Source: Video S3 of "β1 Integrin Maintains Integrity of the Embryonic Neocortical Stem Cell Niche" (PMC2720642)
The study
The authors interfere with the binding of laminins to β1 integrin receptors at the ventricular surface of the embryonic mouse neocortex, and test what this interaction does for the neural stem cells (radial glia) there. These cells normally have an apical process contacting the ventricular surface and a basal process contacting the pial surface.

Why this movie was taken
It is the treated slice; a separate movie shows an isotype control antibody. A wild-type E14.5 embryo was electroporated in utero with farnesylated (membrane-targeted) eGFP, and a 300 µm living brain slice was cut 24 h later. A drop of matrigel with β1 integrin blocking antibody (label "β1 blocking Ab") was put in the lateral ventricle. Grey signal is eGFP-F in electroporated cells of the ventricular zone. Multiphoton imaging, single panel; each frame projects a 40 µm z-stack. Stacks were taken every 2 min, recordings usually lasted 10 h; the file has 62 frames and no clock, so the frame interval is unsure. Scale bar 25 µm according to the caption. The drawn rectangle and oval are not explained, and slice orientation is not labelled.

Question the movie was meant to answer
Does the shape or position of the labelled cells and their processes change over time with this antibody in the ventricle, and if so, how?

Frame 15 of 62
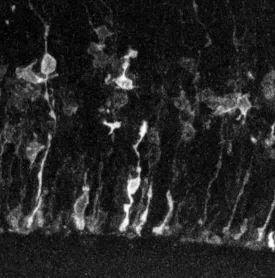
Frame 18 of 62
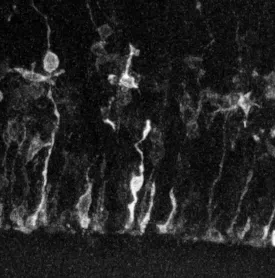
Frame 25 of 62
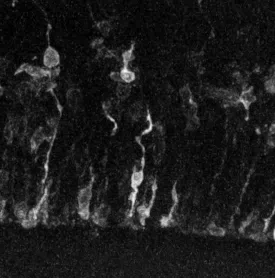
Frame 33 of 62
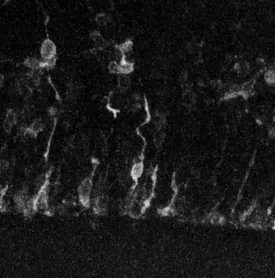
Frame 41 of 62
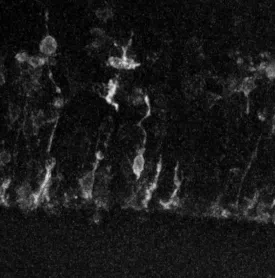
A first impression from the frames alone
The apical process thins from the soma side, then shortens to a stub, while the soma stays in the ventricular zone and the basal process persists. Frames: a thick, rooted apical process gains a thin neck below the soma (clear by 14-16), tapers at the surface (23-25), is a short tail by 30-33 and stays a knobbed stub to 62. Inference: thinning precedes loss of visible contact, so the process may empty its volume before letting go. A simple adhesion failure under tension would more likely recoil at once at full calibre. The soma does not spring basally, so surface contact does not seem to be the only thing holding it there. The timing fits β1 integrin blockade, but ordinary delamination could look similar.

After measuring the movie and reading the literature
Shrinking stem-cell foot looks like focus drift
In the one treated slice shown, one neural stem cell seems to lose the thick process tying it to the brain's inner surface, but the process dims and recovers on alternate frames, as if slipping in and out of the imaged depth, so the movie cannot show that it thins and then lets go.

The claim cannot be settled from this movie: depth is lost in the projection, there is no junction marker, and only one treated slice and one cell are available.

The first reader saw a radial glial cell whose thick apical process thins from the soma side and shortens to a stub while the soma stays. The overall change is in the pixels. A club reaches the surface in frames 2-13, a stub remains from about frame 33, the basal process persists and the soma does not move basally. The order is wrong: the neck is already present at frame 2, and signal goes first at the surface end (18), then mid-process (24), then near the soma.

Nor is it a steady change of shape. At frames 17-34 the process is dimmer on even frames, 18 of 18 times. Without choosing a window, this run has p=0.025, weaker for parts of the process. Two of two neighbouring regions alternate the opposite way. Among blocks chosen only by brightness, 41 of 185 alternate, with both signs (p=0.001), including two on this process. Bleaching or laser flicker would not give two signs. In the control, one process vanishes and returns in five single frames, spaced exactly five apart. That rhythm points to the acquisition, so visible loss does not require detachment.

My best explanation is that the process slips out of the 40 µm stack, apical end first, while fading and loss of saturation narrow it further; about 65% for this cell, frames 18-34. Stacks were collected at several locations in turn, which makes refinding error plausible. Drift and tilt are inferred, not seen.

Several results go against me. Distal narrowing at 13-17 precedes the alternation. Alternation stops after 34. Of 38 blocks losing over half their signal, 33 do not alternate, so jitter does not explain most fading in the field. Parity predicts long-term loss only weakly. The control has no odd/even pattern, and the treated process has no rebound as strong as the control's. Real gradual retraction therefore stays at about 25%, helped by the paper's fixed-tissue counts. Emptying before release has no support.

The paper shows this very cell in Figure 5C as end-foot detachment but gives no calibre over time. The nearest papers opened describe retraction after Lzts1 overexpression and end-foot constriction before abscission. Nothing new is established biologically. The detachment claim also rests on fixed counts, but this one cell is weak evidence for it.

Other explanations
1) Real detachment with gradual retraction after β1 blockade, partly hidden by jitter (about 25%). FOR: distal narrowing at 13-17 before the alternation; only downward net trend, never full recovery; stub to the end; fixed-tissue counts show fewer attached processes (Figure 4G-J). AGAINST: the segment missing at 24 is visible at 25; no junction marker; n=1 cell.
2) Process empties its volume before release, the reader's idea (about 4%). AGAINST: neck is present at frame 2 and does not narrow before the distal part is lost; volume cannot be measured in a saturated projection; soma growth not tested.
3) Ordinary delamination (about 5%). FOR: known in live slices. AGAINST: no basal soma movement; fate not tested.
4) Bleaching/saturation alone (contributes, not sufficient). AGAINST: right-hand process fell from 168 to 133 by frame 32, this one from 220 to 49; bleaching cannot alternate with two signs.

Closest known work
PMC2720642 (opened): nearest; same cell, end-foot detachment reported; no calibre over time and no alternation.
PMC6592889 (opened, passages): live apical process retraction after Lzts1 overexpression in mouse slices; different cause.
PMC5653239 (opened, passages): actin-ring constriction at small end-feet (1-2.5 µm) and live abscission with process withdrawal in chick spinal cord; narrowing before release, but at the end-foot ring, not along the shaft.
PMC7892903 (opened, passages): review; junction-ring constriction accompanies delamination, abscission not reported in developing mouse brain.
PMC5945229: abstract only. PMC4066580: not available.
Left as new biologically: nothing established. What remains is a caution that this cell's loss is confounded by frame-locked dropout.

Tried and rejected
Soma centre-to-rim ratio as evidence that the stack cuts the soma: noisy, no trend. Field-wide parity versus long-term trend: rho 0.14-0.18, null maximum 0.19-0.23. The p=0.0002 for frames 17-34 used a window chosen after seeing the pattern; the window-free p=0.025 replaces it. Neighbour regions were hand-chosen, so the brightness-chosen block test was added. Process parity at 4-16 failed (missing value). Tracking after about frame 33 follows neighbours, so late widths are ignored. Early growing-structure values have the opposite parity (1 of 13, p=0.047) but image drift moves the box. First block test crashed and was rerun.

